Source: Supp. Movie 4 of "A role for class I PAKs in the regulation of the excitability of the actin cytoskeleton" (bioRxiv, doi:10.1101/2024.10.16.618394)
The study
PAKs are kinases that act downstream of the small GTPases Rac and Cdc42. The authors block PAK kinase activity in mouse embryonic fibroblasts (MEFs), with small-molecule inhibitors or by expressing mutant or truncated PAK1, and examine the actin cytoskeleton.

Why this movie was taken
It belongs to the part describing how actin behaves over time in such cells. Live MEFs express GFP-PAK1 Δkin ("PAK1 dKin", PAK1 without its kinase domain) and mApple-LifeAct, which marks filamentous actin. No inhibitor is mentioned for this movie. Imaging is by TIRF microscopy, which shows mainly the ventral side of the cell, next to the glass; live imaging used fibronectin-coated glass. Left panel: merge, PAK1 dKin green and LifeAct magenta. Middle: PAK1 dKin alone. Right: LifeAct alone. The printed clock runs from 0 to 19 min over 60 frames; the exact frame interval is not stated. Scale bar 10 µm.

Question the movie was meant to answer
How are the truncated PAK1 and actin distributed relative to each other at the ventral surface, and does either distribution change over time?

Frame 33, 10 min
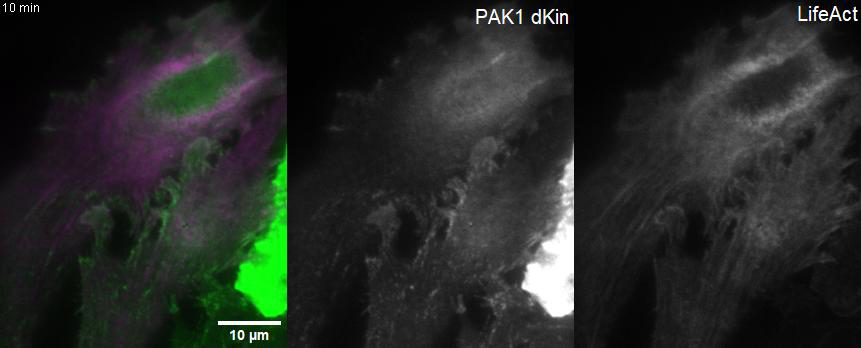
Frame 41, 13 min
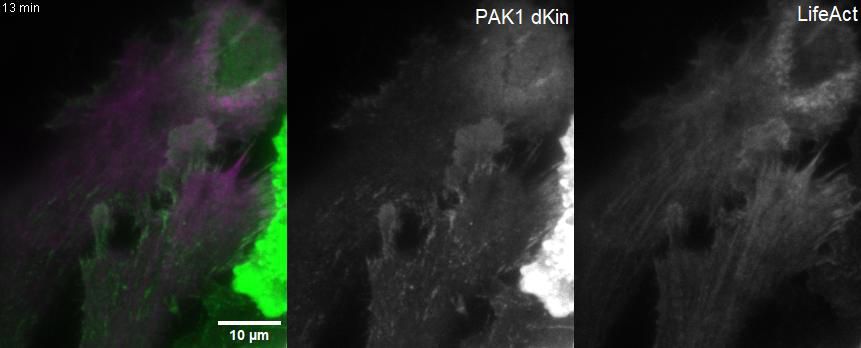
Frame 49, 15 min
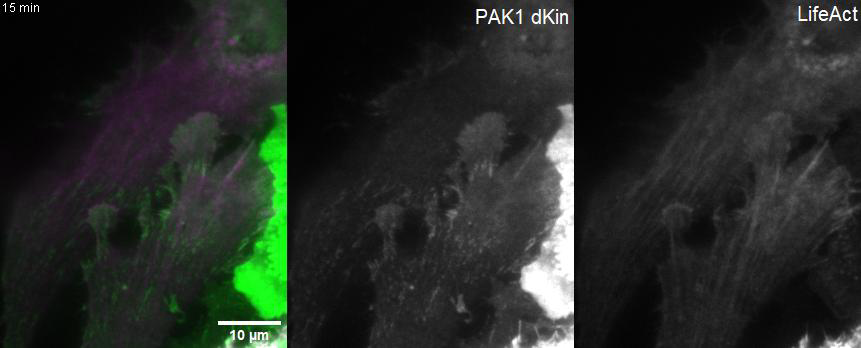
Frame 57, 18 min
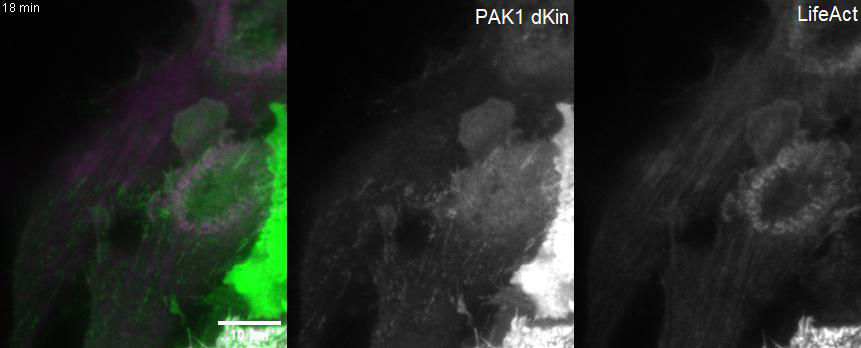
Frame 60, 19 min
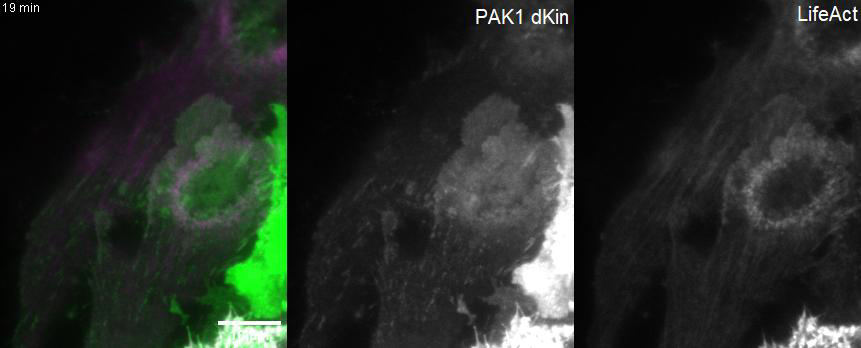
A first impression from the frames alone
PAK1 dKin domain forms before the F-actin belt, and the dark interior opens by actin clearing. Seen: PAK1 dKin rises broadly at 14-16 min while LifeAct still shows fibres. Puncta then gather, the centre clears and a closed belt appears at about 17 min, with PAK1 dKin still high under it. Inference: a GTPase or lipid domain may be established first, with actin as its delayed output and delayed loss. The apparent exclusion of the two signals would then be a difference in timing. A kinase-deficient fragment that arrives early could also influence initiation. Stress fibres may hide early puncta, and closer contact with the glass could raise PAK1 dKin.

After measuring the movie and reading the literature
PAK1 patch is in place before actin ring
In the single ring birth that could be measured, a broad patch of shortened PAK1 reaches its plateau before a closed actin ring is seen, and the middle of the ring then darkens because actin is lost while PAK1 stays; whether actin starts later than PAK1 could not be settled.

When PAK kinase activity is blocked, these fibroblasts make rings of actin spots around membrane patches rich in PIP3 and PAK1. The question was whether, at the birth of a new ring late in this movie, truncated PAK1 arrives first and actin follows. The movie offers one such birth, and no other movie opened carries PAK1, so every timing statement rests on 1 of 1 events. There is no reporter for Rac, PIP3 or membrane.

What holds is the later half. PAK1 dKin is half-way up at f49.7 and near its plateau by f52, at nearly the same time from the centre out to 33 px. Central LifeAct begins to fall at f51 and drops from 64 to 38 by f57, well beyond general fading, while PAK1 stays high. The belt peaks at f54, about four frames after PAK1 was half-way up there. So the domain is in place before the belt closes, and the dark interior opens by loss of actin.

What does not hold firmly is that PAK1 rises while actin is still only fibres. At the centre the LifeAct half-rise lags PAK1 by 0.0 frames (-0.8 to 1.2) and the spot-filtered signal by -0.7 (-1.7 to 0.4). Simulated delays show that four frames would have been noticed but one or two would not. Nor is a joint start well shown: the actin bump at f50 is lower than the fibre signal at f43, and as many spot-like maxima were counted at f41-44. At the rim, filtered spots lag by 2.6 frames, unfiltered LifeAct by none.

My best account is a near-joint start with delayed actin loss (0.55), ahead of a strict relay (0.3). The paper's own graph for the first ring shows an actin pulse during the PAK1 rise, then actin loss under a PAK1 plateau. In Movie 3, 1 of 2 ring births clearly hollows out from a filled cluster. Against a simple PAK1-then-ring rule, an earlier PAK1 rise in much the same place gave no belt, and at edges in Movie 6 actin rises slightly before the PIP3 marker. Spreading nearby may have added to the PAK1 signal, but contact cannot make the two signals part.

Signalling patches that template an actin rim are well established in Dictyostelium, and the paper proposes that PIP3 domains organise these rings. What is left is the timing of one birth: a useful example, not a new mechanism. What starts it and what clears the actin are untested.

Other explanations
1. Strict relay: PAK1 domain first, actin as delayed output. FOR: onset fits mostly put PAK1 1-2 frames ahead (and two of four windows); rim spots lag 2.6 frames. AGAINST: zero half-rise lag at the centre, though a pulse cut short reaches half-maximum early; one fit window (39-51) reverses the LifeAct order. Probability 0.3.
2. Closer contact with the glass, or membrane folding. FOR: the neighbouring gap at upper right fills by protrusion at f46-50; no membrane marker. AGAINST: LifeAct falls about 43% while PAK1 stays high; PAK1 outside is flat. Contact cannot explain the divergence but may add to the rise. As main cause of the PAK1 rise 0.12; as contributor about 0.35.
3. Glare from the saturated neighbour. FOR: GFP beside its edge does rise, 99 at f40, 115 at f49, 126 at f56. AGAINST: the patch has a left border near x=165, far from it, and rises mostly at f48-52. Probability 0.03.
4. PAK1 dKin starts the event. The construct raises ring frequency in the paper's fixed-cell counts; timing in one cell cannot separate cause from reporter. Untested; can coexist with the others.

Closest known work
Nearest: PMC12273633 (opened), the journal version; same movie and first-ring graph; birth order not found in the passages read. PMC5154761 (opened): Dictyostelium PIP3/Ras/Rac patches ringed by SCAR/WAVE and F-actin, forming even without F-actin; same template idea, other organism, no PAK fragment. PMC7616836 (opened): new cups appear as small PIP3 concentrations at a site of actin polymerization, then the domain expands; same joint start, but here PAK1 rises almost at once over the area. PMC12111861 (opened): actin waves in frustrated phagocytosis leave an interior with disrupted cortical actin. PMC3206032 (opened): PI3K/Rac-dependent ventral actin waves, also in MEFs, with half-maximum lags, for integrin. PMC7614961 (abstract only): PIP3 domains expand from small origins. Left as new: the timing of one ring birth with PAK1 dKin and actin in a MEF.

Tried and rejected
Whole-movie cross-correlation: mixes several rings and depends on window. Change-point onsets: PAK1 f45.5-47.25 and LifeAct f43-51 depending on window, because fibres fade first. Tile-wise peak times: often land on fibre frames. Band-passed LifeAct energy: intervals too wide. Central spot counts: not specific, fibres give equal counts at f41-44. Edge alignment in Movies 6 and 7: moving cell edges only, no births. Glare and saturation: not sufficient.

